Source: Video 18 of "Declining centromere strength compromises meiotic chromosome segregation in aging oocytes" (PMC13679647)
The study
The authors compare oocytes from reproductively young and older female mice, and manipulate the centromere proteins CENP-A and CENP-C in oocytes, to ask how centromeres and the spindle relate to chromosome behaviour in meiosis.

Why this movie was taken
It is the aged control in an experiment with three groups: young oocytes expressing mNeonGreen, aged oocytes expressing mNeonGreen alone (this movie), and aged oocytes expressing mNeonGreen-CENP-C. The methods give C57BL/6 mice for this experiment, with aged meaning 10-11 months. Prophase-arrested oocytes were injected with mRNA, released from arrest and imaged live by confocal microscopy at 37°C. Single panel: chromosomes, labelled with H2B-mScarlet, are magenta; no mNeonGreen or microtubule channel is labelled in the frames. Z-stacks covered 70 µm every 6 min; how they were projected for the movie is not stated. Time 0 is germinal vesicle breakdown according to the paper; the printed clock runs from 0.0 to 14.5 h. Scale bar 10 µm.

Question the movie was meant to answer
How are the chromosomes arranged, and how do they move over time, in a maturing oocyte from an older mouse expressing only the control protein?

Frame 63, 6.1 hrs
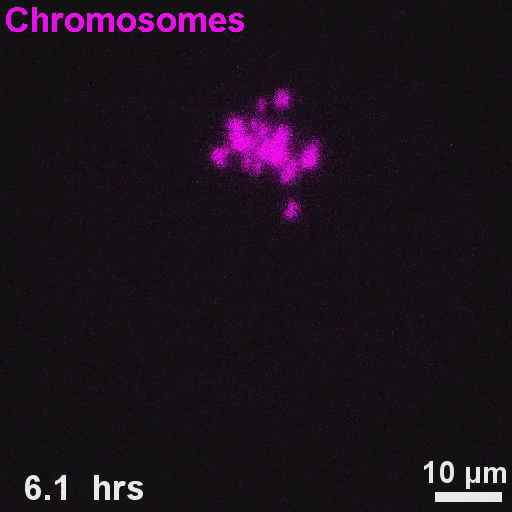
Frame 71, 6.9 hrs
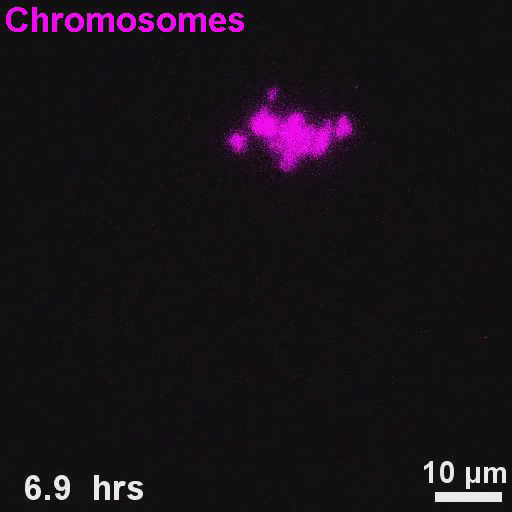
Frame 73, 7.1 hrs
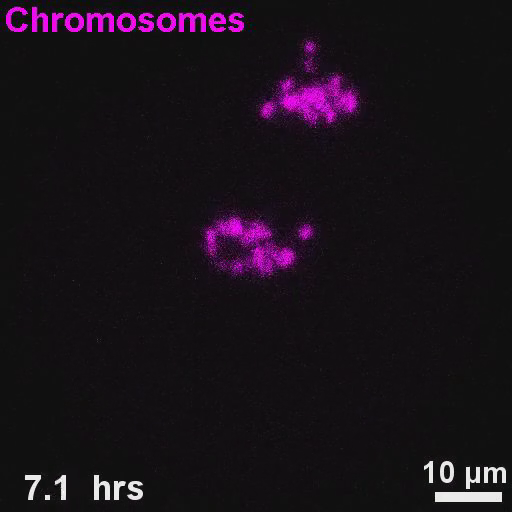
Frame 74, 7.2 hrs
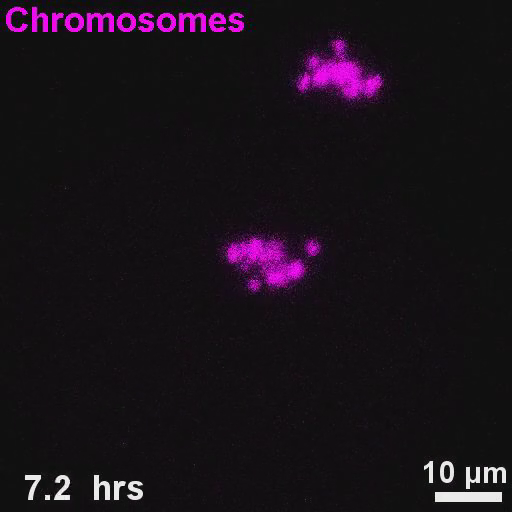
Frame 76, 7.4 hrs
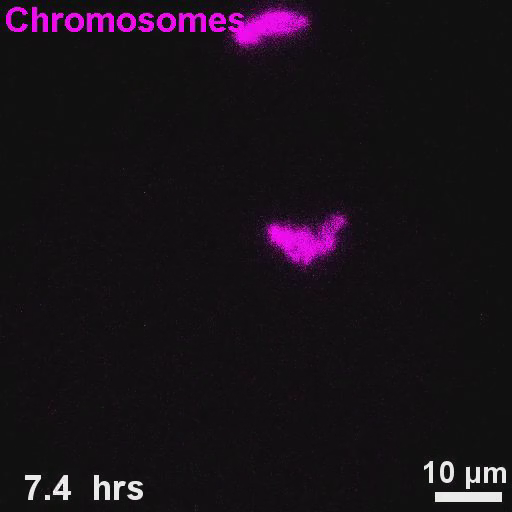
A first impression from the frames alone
Small dim chromatin lies poleward of the plate before anaphase and leads one set during anaphase. The frames show a small dim H2B body beside the upper outlier at 5.7 and 6.1 h, a dim body on the same side at 6.9 h, two faint pieces in line with the division axis at 7.1 h, and one leading body at 7.2 h. Chromatin ahead of its set is the opposite of a laggard. It is known that bivalents in aged mouse oocytes often separate early into univalents. My inference is a univalent or separated sister chromatids already committed to one pole before anaphase. A small or out-of-focus chromosome is an alternative, and continuity between sightings is not proven.

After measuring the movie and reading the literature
One chromosome runs ahead in an aged egg
In one egg cell from an older mouse, chromosome material with about the signal of one separated chromosome ran several micrometres ahead of its group as the chromosomes parted, but whether it had come loose beforehand cannot be told.

What is missing comes first. The movie has no kinetochore or spindle label, the original stacks were not available, and the egg's chromosomes could not be counted reliably. Whether the body is a univalent, and why it leads, is therefore untested. The claim kept is narrow: in the one division of one aged control oocyte, some chromatin ran far ahead of its set.

By about 5.5 h most chromosomes form a loose plate with several outside it. On the later polar-body side a bright outlier is accompanied by a smaller, dimmer body in frames 57-60 and 63-64, and a small body projects from the plate in frames 70-71. These are real signals, 90-123 times background SD, and the dim one has about 0.6 of its neighbour's signal. It is not separately visible in frames 61, 65 and 67-69. The bright outlier drops to the array by frame 69 and its sideways drift leads towards the frame 70-71 body, so the earlier and later sightings may be different chromosomes.

The anaphase event is firmer. In frame 72 two pieces in line lie ahead of the upper set, the farther 8.8 µm beyond its median front. The gap falls to 5.5 and 1.9 µm as the set catches up. Together the pieces have about one separated homologue's signal, and one body remains in frame 74.

Of four scorable comparison movies, none has a lead of this size: furthest forward extents are about 4.4-6.0 µm, against 8.1 µm here (v11 would be about 5.5 µm after scale correction). The aged oocyte given CENP-C looks similar by eye, but its value is no larger than in young or control oocytes. Small outlying bodies appear in those too. A short lead is ordinary, and one aged control movie cannot show an age effect.

The simplest account is a homologue from a poorly aligned bivalent that started nearer its pole. A univalent is the main rival: in aged mouse oocytes, live tracking showed most errors preceded by bivalent splitting, and a preprint reports univalents in spreads. Brightness cannot decide, since isolated early bodies range from 3.1 to 16.5.

The source paper reports misalignment before anaphase in 39% of aged oocytes and afterwards scores persistent laggards. I found no leading chromosome in the passages read, and Fig. 6 could not be viewed. This is best filed as one instance of age-related misalignment followed by an unusually early mover.

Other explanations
1. Univalent, or univalent with parting sisters, from early bivalent separation: about 30%. For: about 0.6 of a neighbouring bivalent's signal, about one homologue's worth in anaphase, displaced position, aged oocyte, univalents established in aged mouse oocytes. Against: no partner identified, no kinetochores, track broken (61, 65, 67-69), no independent oscillation shown. Two pieces in line fit a stretched dyad equally well.

2. Small chromosome, or one end of a bivalent, dimmed by depth or orientation: about 20% as the whole story, and compatible with the best explanation. For: 103 detections of isolated bodies in frames 14-21 (the same bodies repeat between frames; presumed bivalents) span 3.1-16.5 in aperture signal, 10th-90th percentile 7.5-13.5, so projected signal cannot give ploidy. Against: 0.6 of the neighbour is below the 10th percentile relative to the median (0.73).

3. Noise, splice or focus jump as the source of the bodies: not supported.

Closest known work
Nearest: PMC4507009 (opened by passages). Live kinetochore tracking in aged mouse oocytes: hyperstretched bivalents split into univalents that oscillate independently and often predivide; 80% of errors were preceded by this (20 of 275 aged oocytes had errors, 0 of 167 young). Same: aged mouse oocyte, displaced chromosomes before anaphase I. Different: 3D kinetochore tracks, 16-month mice. Left as new here: only a description of one body ahead of its set; the passages read do not single this out.

PMC13192740 (preprint, opened by passages): univalents in metaphase I spreads from aged mice, shorter chromosomes affected earlier. Different: fixed spreads.

PMC13679647 (source, opened): misalignment at anaphase onset in aged oocytes; a leading chromosome was not found in the text read.

PMC12618256 and PMC4755749: abstracts only; related cohesion loss and bivalent disintegration.

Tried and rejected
Chromosome counts: 15-18 peaks in frames 88-92 including two false peaks from the scale-bar text, with overlap; gain or loss cannot be tested.

Ploidy from brightness: isolated early bodies vary about fivefold in projection.

Following the leader into the polar body: a lone fragment persists there (r6 8.8-12.2, frames 89-140), but the set is partly hidden by the label or edge around frames 75-78, so identity and expulsion are unproven.

Two-cluster measure at frame 72: invalid, the sets are unseparated and the split was wrong; the set-front row was used instead.

v19 as a repeat: my first report counted it; withdrawn because its extent (4.5-5.2 µm) does not exceed the young v17 (6.0) or control v7 (5.1).

Leader "stays still": corrected, it also moves sideways with the set.

Earlier dim pairs at frames 19-22 and 41-44: cannot be linked to this body.

